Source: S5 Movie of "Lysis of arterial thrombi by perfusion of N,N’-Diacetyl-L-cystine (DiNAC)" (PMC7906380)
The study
The authors perfuse pig whole blood through a narrowed (stenotic) glass tube to make platelet- and von Willebrand factor (VWF)-rich "white" clots under arterial flow, then perfuse candidate clot-dissolving agents and compare them with a saline control.

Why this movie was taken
It is the run with ADAMTS-13, a protease that cleaves VWF (recombinant human, 1 µg/mL in saline). One view from above through a dissecting microscope with a colour camera; no fluorescent marker, colours are those of the sample and lighting. The tube has a 1.5 mm inner diameter, is narrowed by 60-80% in diameter and is coated with fibrillar collagen at the stenosis. Lightly heparinised blood is pumped first (initial wall shear rate 3,500 per s) until upstream pressure has risen by 30 mmHg; the agent is then perfused at 1 ml/min for one hour. Images were captured at 5 per second during treatment; playback speed is not stated, and there is no clock or scale bar.

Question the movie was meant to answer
What happens at the stenosis during blood perfusion, and does any material there change in area during ADAMTS-13 perfusion?

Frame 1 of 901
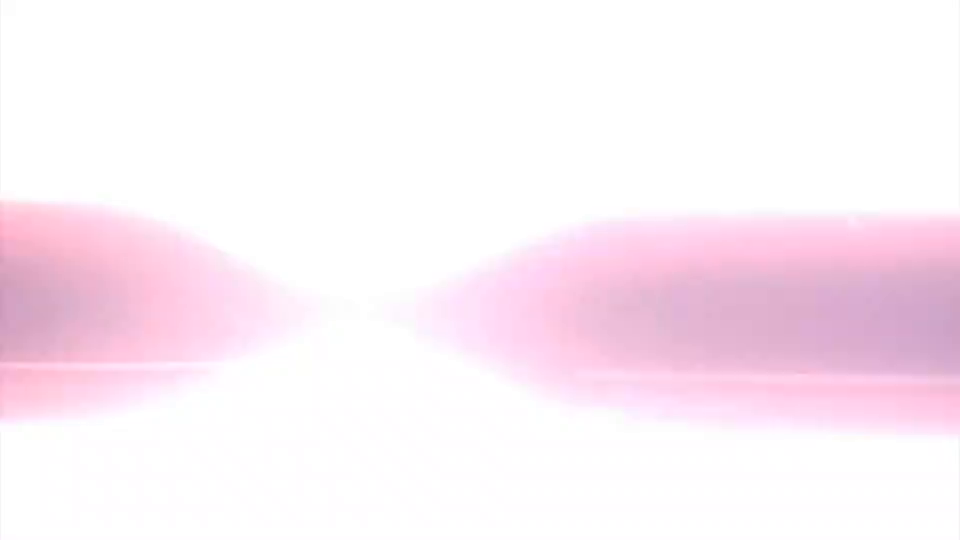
Whole pig blood fills a glass model of a narrowed artery, and the system being tested is how platelets and VWF build a clot on collagen where flow is fastest. From other work, VWF binds exposed fibrillar collagen and, at high shear, stretches so that its A1 domains catch platelets through GPIb. The captured platelets activate, hold one another through integrin αIIbβ3 and release more VWF, and the mass grows into the lumen, raising resistance and hence the upstream pressure. With light heparin limiting thrombin, such clots are expected to be poor in fibrin and red cells. ADAMTS-13 cuts the A2 domain of stretched VWF, so the experiment asks whether cutting those tethers can dismantle a formed clot.

At this moment the system appears to be in the blood phase, probably early. Haemoglobin in the red cells absorbs light across both wide segments, most strongly where the blood column is deepest, and the signal fades toward the throat as the light path shortens. No distinct platelet mass is visible, but the throat is so overexposed that a thin deposit on the collagen would be missed. One still frame shows neither flow nor its direction.

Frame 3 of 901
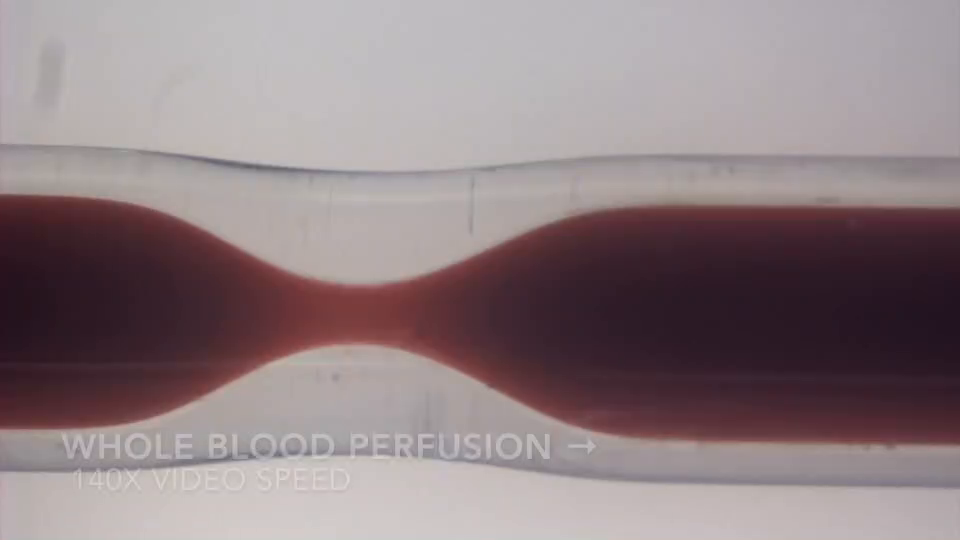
Blood is passing through an open stenosis, and no clot is yet large enough to see. The jump from a washed-out to a dark picture is an exposure change, not biology, but it reveals the throat that was hidden before. Red cells fill it from wall to wall with smooth, nearly symmetrical margins and no pale platelet mass. The blood there looks lighter mainly because the light path through haemoglobin is shorter. The on-screen label settles what frame 1 could not, confirming whole-blood perfusion and giving its direction, from the shorter visible wide segment into the longer one, at 140× speed.

The throat is about a quarter as wide as the segment upstream, so wall shear there should be roughly 60-fold higher, since it scales with the inverse cube of diameter. VWF is probably already binding the collagen, unfolding and catching the first platelets, but a layer that thin would not be resolved. This open lumen is the baseline for judging clot growth.

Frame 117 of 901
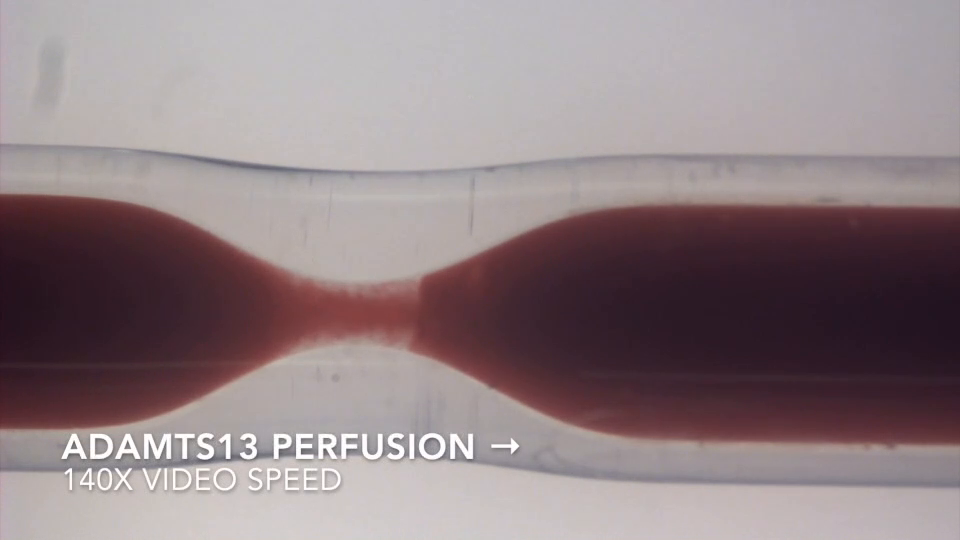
Platelets have built a clot on the collagen-coated throat. Pale, ragged deposits first appear as small tufts on both walls, then thicken and merge into a nearly continuous lining, leaving a narrower blood-filled channel. Their paleness means they exclude most red cells, as expected of a platelet- and VWF-rich clot, which other work describes as white and more porous than coagulation clots [PMC6863762]. The separate early tufts fit platelets arriving at scattered VWF-collagen sites, then recruiting more platelets through VWF and αIIbβ3, although neither molecule is visible here.

Growth is not wholly smooth. At about frame 89 a red-cell-free band briefly spans the upstream part of the throat and is gone by the next view, after which the lining looks thicker. That is too brief for growth across the channel; a passing gas bubble or loose clot could do it.

The clot ends in an abrupt step just past the narrowest point, probably because shear falls as the tube widens or because the collagen ends. The lighter zone up to that step suggests clot above and below the channel too.

The label now says ADAMTS-13, but undiluted-looking blood still fills both wide segments, so platelets and VWF are probably still arriving and the clot may yet grow before the enzyme reaches it.

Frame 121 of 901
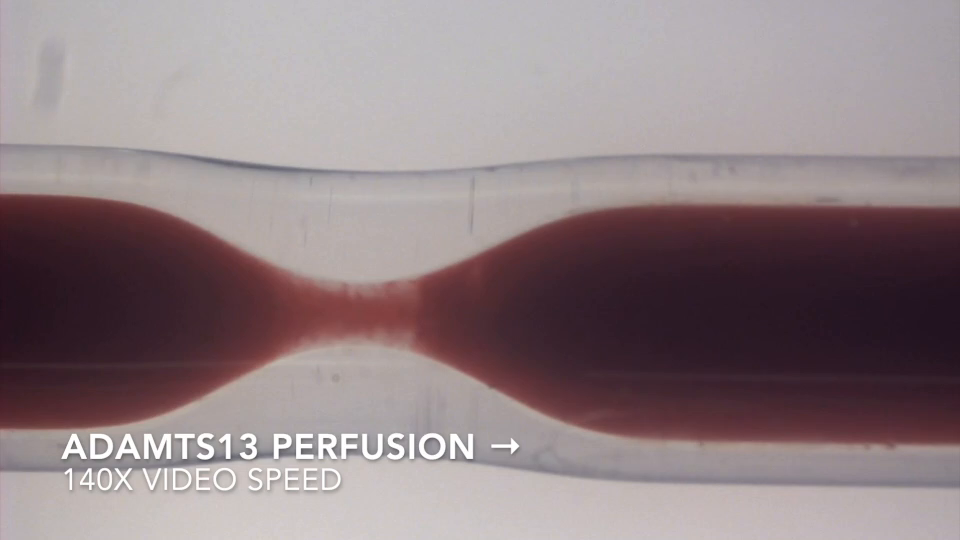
The platelet clot did not visibly change. Its pale lining keeps its place on both walls, and the step past the narrowest point stays where it was. The step's sharpness varies a little from view to view, as it did while the clot was growing, and small red-cell-filled notches near it shift; red cells moving beside the clot are enough to explain that.

ADAMTS-13 is unlikely to have reached the clot. At 1 ml/min, saline should replace most of the blood in this short stretch of tube within seconds, yet both wide segments remain as dark as before. The enzyme has therefore probably not arrived, or flow is paused for the change of fluids, so nothing here bears on VWF cleavage.

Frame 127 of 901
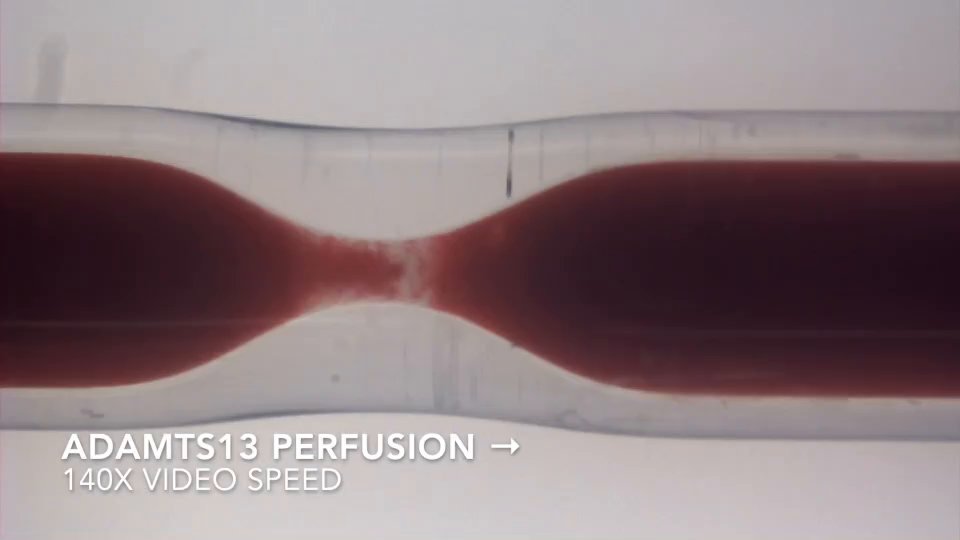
A gap in the red-cell column crosses the throat while the wall clot stays. A ragged, pale band first spans the upstream part of the channel, then by the last frame lies about one throat width downstream, just short of the old step, with dense blood on both sides. Fresh growth is too fast to explain it. A gas bubble or a pocket of red-cell-poor fluid let in as the tubing is switched fits best: a similar band passed at about frame 89, and in another run of this study pale plugs fill the throat during blood perfusion and soon vanish, leaving the wall clot in place. Loose clot sliding along the channel could look similar.

The pale lining remains visible on either side of the band, so it has not been stripped off. Blood in both wide segments remains undiluted, and the tube itself shifts and tilts, which points to handling during the fluid switch and not to VWF cleavage by ADAMTS-13. No clot loss is shown.

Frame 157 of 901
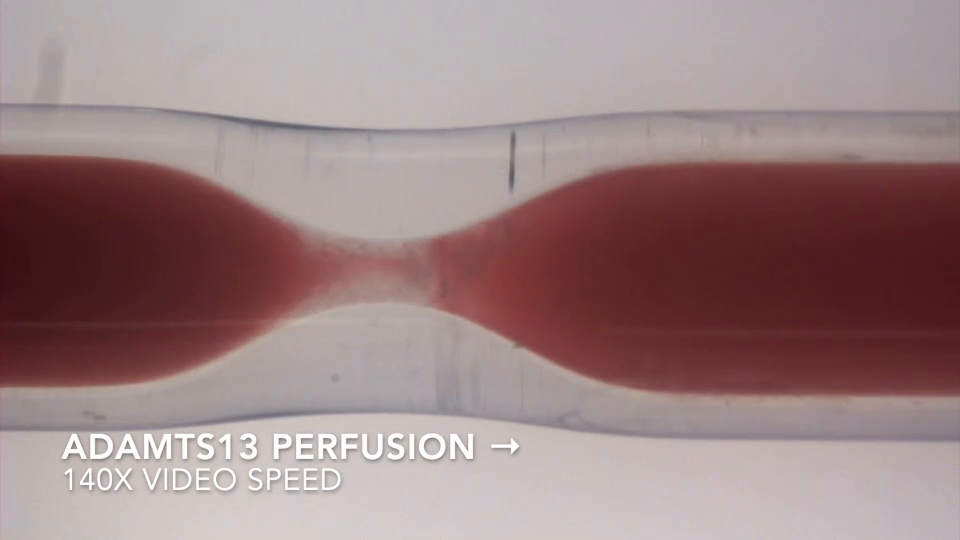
The platelet-rich clot is probably still growing as the fluids change. While blood is still undiluted, the red-cell channel through the throat narrows by about 15% between frames 129 and 143, so residual blood was probably still delivering platelets and VWF after the label had changed.

The saline carrying ADAMTS-13 then probably begins to arrive. Blood lightens abruptly from about frame 145 on both sides of the throat, while the background brightens only by a few per cent, so dilution is likelier than exposure. Many red cells remain, so washout is incomplete.

The pale band in the throat has gone by frame 129, leaving the channel open and the step sharp, so it was passing through and did not lodge. As dilution proceeds, the channel shrinks to a thin, hazy thread and the throat turns almost wholly pale up to a notched downstream edge. Thinner blood also makes clot above and below the channel easier to see, so this later narrowing cannot all be counted as growth. ADAMTS-13 may now be meeting VWF, but no clot loss is visible.

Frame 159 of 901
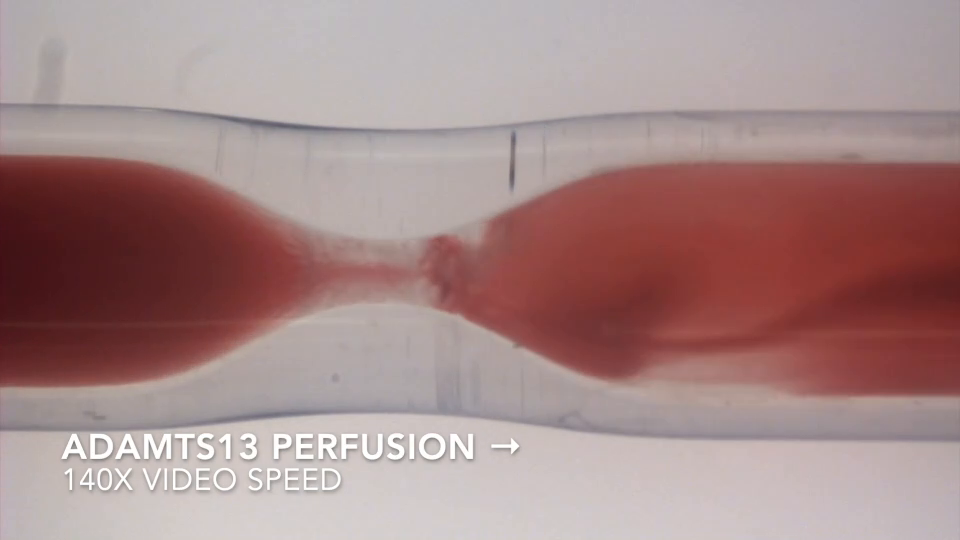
Fluid poor in red cells is now getting past the clot and mixing with the blood beyond it, so the clot still leaves a path for flow. The downstream segment lightens unevenly, with a nearly clear pocket along one wall and a dark, curving band of red cells, while background brightness changes little. The fluid is probably the ADAMTS-13 saline, and the pocket fits slow, recirculating flow where the tube widens.

The upstream segment is less dark than whole blood was but stays much denser than the downstream one, so dilution there is only partial. Saline, lighter than red cells, may be layering over the blood there, hidden in this view from above; backflow from downstream is another possibility.

The platelet-rich lining stays in the throat and looks more distinct around a thin red-cell thread. Red cells form a lumpy knot at its downstream end, probably caught in clot folds or slow eddies. Loss of red cells from the lumen is not clot lysis, and no VWF cleavage can be inferred.

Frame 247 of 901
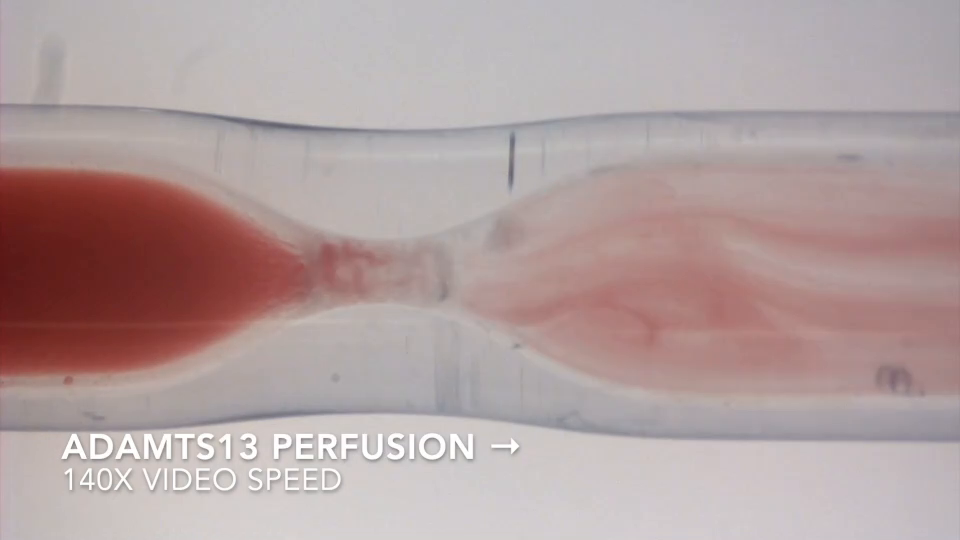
The main platelet-rich clot persists while red cells are cleared around it in bursts. Downstream blood thins into swirls, refills several times, then clears to faint streams, so the throat still passes fluid. The refilling was probably red cells released from upstream or slowly recirculating beyond the throat.

Two grey tufts, probably platelet-rich clot, show just beyond the throat as the fluid clears. The one by the wall stays. The other, near the opposite wall, is visible until about frame 203 and gone by about 205–211, while a rounded lobe becomes clear on the clot's downstream edge; it either broke off or folded back onto the clot. ADAMTS-13 has probably arrived, but moving fluid alone could do this.

The upstream pool stays dense but draws in from both walls, leaving a clear rim. This supports my earlier guess that red cells have settled beneath the saline, where slow flow carries them off poorly.

In the throat, the central red-cell thread breaks up into scattered patches in mottled pale material. Flow has probably found other paths through or around the clot, and late platelet capture from the residual blood may have narrowed the old one. A small dark body settles on the downstream wall, perhaps an embolus or a bubble.

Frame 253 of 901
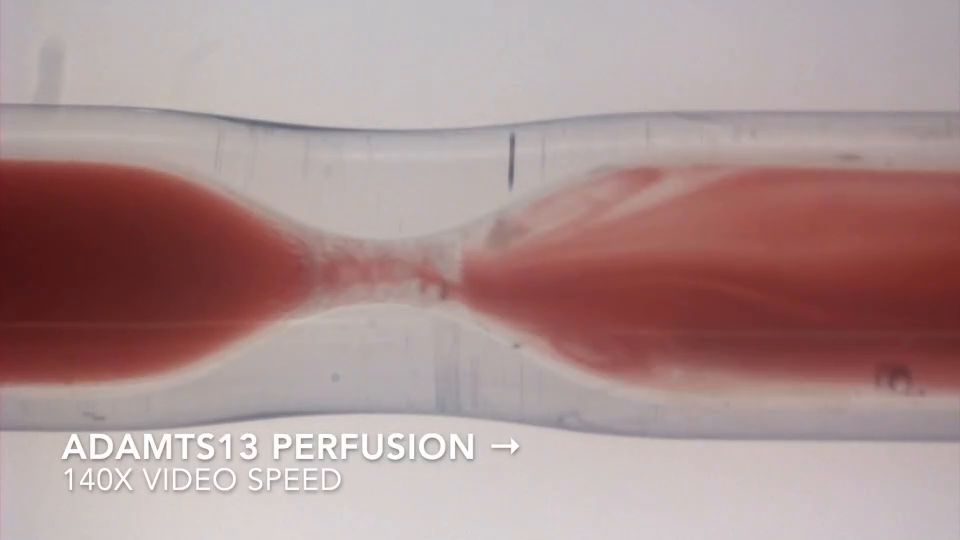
The platelet-rich clot remains permeable to flow, and a fresh load of red cells now comes through it, reversing much of the downstream washout. Red cells first leave the throat as separate streams, then abruptly fill most of the downstream segment, starting at the sharp step. Separate streams suggest several gaps through or around the clot, although mixing could also divide one jet.

The upstream pool widens and darkens rather than draining. This weakens my account of settled red cells being slowly carried off; blood left in the upstream tubing has probably arrived, with less ADAMTS-13 saline diluting it.

Within the throat, the scattered patches reconnect into an irregular red-cell path that exits near one wall, so the channel had not closed for good. The grey tuft beyond it stays put while streams skirt it, leaving a pale wake, which fits firmly attached clot. The dark body downstream also holds its place. No clear clot loss, and so no sign of VWF cleavage, is visible.

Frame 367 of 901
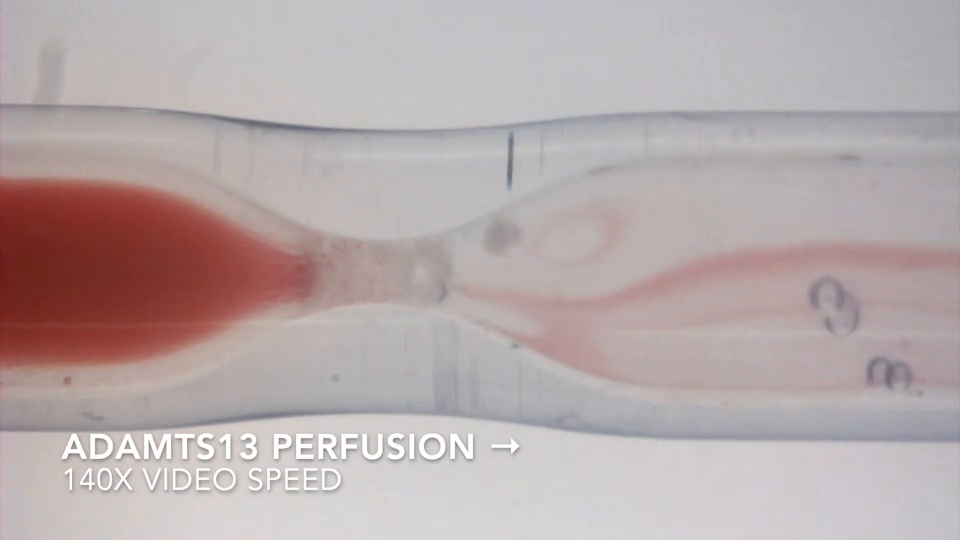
Saline, presumably carrying ADAMTS-13, is washing red cells off the platelet-rich clot, but the clot itself stays. The throat's red-cell path fades, leaving mottled pale material that fills the throat up to much the same downstream edge, and the grey tuft holds. Loss of red cells does not mean the channel has closed: faint streams still emerge. They first hug one wall, then spread and curve across the lumen, so the outflow path is changing, through small clot shifts or varying flow. A closed loop of red cells beyond the tuft fits an eddy sheltered from the jet.

The upstream pool narrows and lightens again, with a clear rim. This restores settled red cells as a likely explanation, with saline passing above them.

A ring-shaped body appears as a dot downstream and grows in place, as does the earlier one by the wall. Both are therefore probably gas bubbles, making an embolus less likely. No loss of clot area is evident, so VWF cleavage, if occurring, has not visibly dismantled the clot.

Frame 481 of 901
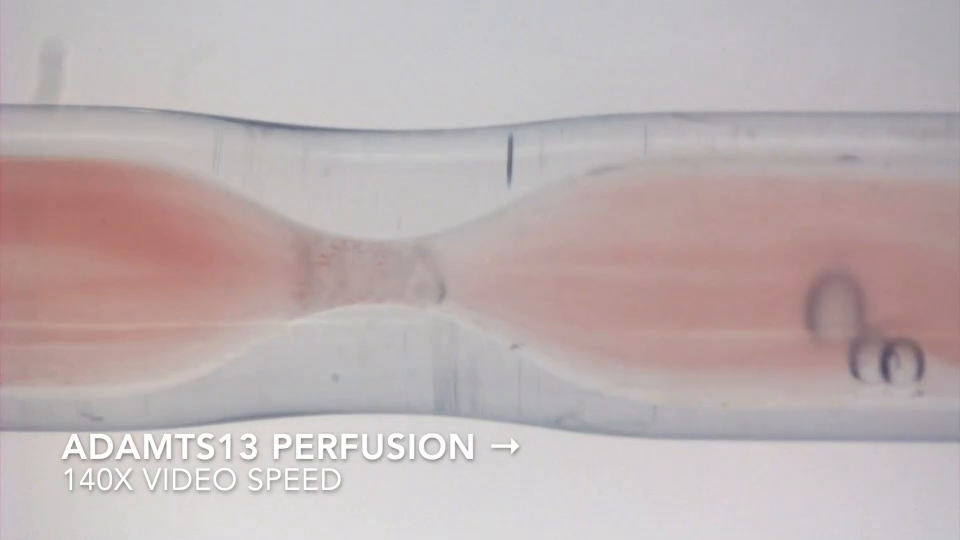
The platelet-rich clot loses two pieces from its downstream side, while the main mass stays in the throat. First a lobe on the clot's downstream edge swings loose, stretches into the lumen and goes between about frames 399 and 411; a small grey fragment lies briefly near the opposite wall. The edge there ends about 80 µm farther back, a loss of roughly 4% of the clot area in view. Then the grey tuft beyond the stenosis stretches across the lumen, is swept downstream and is gone by frame 439, in fluid clear enough to show it. My earlier reading of it as firmly attached no longer holds.

ADAMTS-13 may have weakened VWF tethers, but flow was also disturbed. Red cells surge from upstream, and ring-shaped gas bubbles appear in front of the clot at frames 427 and 439–441, then vanish, probably by squeezing past it. The lobe went before the first of these was seen, whereas the tuft stretched out soon after it. Drag, with passing gas in the tuft's case, could have torn both away; this run alone cannot separate these causes.

The settled red cells upstream are stirred up, spread to the walls and thin out as dilute red cells fill the downstream segment, so flow clearly still passes the clot. The loss is local detachment, not general lysis.

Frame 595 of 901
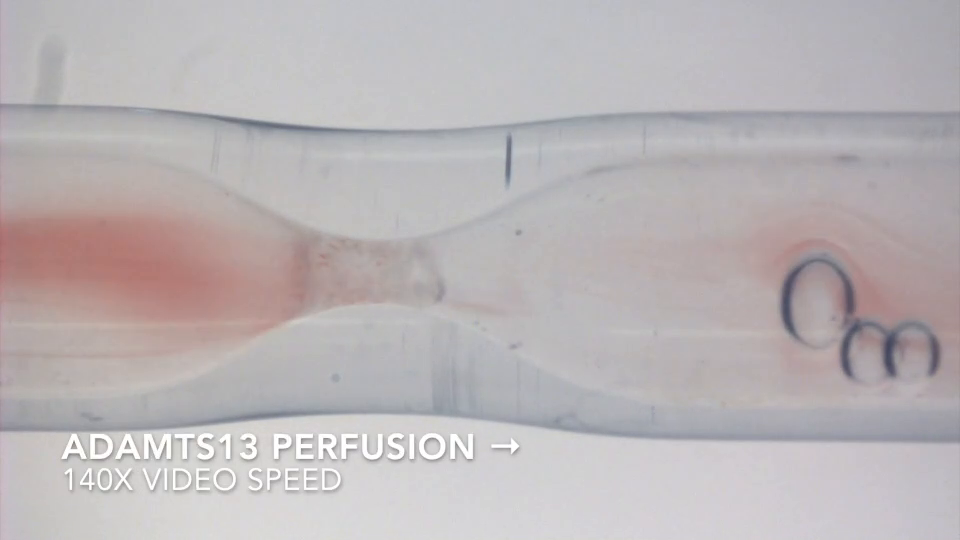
The platelet-rich clot holds its place in the throat while saline, presumably carrying ADAMTS-13, clears most red cells from beyond it. Its mottled filling and notched downstream edge keep nearly the same outline throughout, so no measurable loss of area is evident. Any VWF cleavage has not visibly released the main mass, perhaps because platelet contacts through αIIbβ3 still hold it or little VWF is accessible to the enzyme.

The grey tuft does not reappear in the now clear fluid, which strengthens the case that it was lost, though not that ADAMTS-13 caused it.

Red cells leave mainly as a thin stream along one wall, which fades, strengthens and fades again, so the clot remains permeable, probably through a gap near that wall. Upstream, the settled pool narrows, spreads, thins and then darkens again, so supply from it or the tubing is still irregular. The downstream rings keep clear centres and the largest grows slightly, supporting gas bubbles; red cells curl around them.

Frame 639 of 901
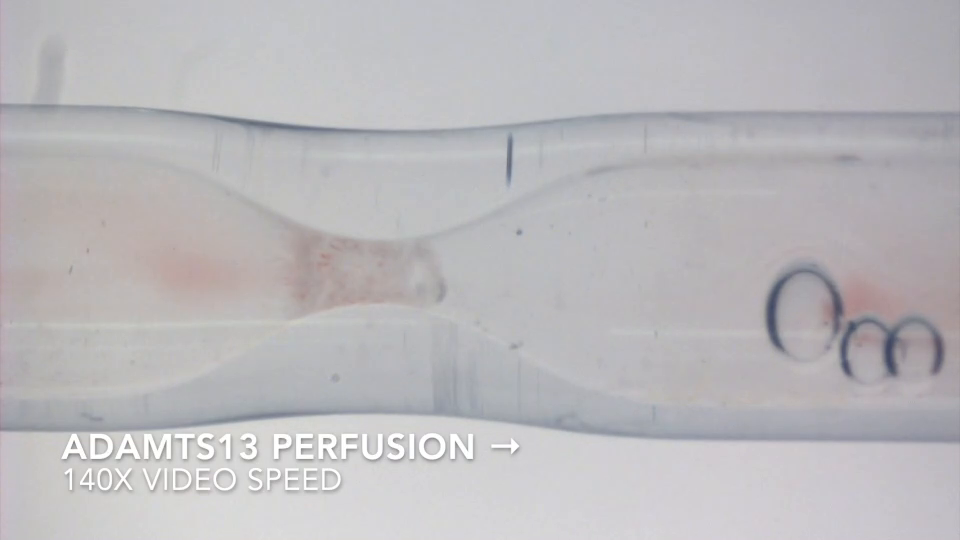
The platelet-rich clot stays intact as most of the remaining red cells wash away, so its edges can now be judged with little blood hiding them. Its upstream border and notched downstream edge hold the same positions, and no measurable area is lost. Any cleavage of VWF by ADAMTS-13 has still not freed the main mass.

The mottled throat stays reddish while the fluid on both sides turns nearly clear, so many of these red cells are probably trapped in or on the clot rather than passing through. The downstream tip is paler, as expected of material richer in platelets.

Upstream, the settled pool narrows, breaks into patches and fades to a faint smear, so its supply is finally running low. Red cells first leave the clot in thin streams that part around the largest bubble, then in fainter wisps, and linger in its sheltered wake. The streams' disappearance probably reflects too few red cells to trace the flow, not closure of the path.

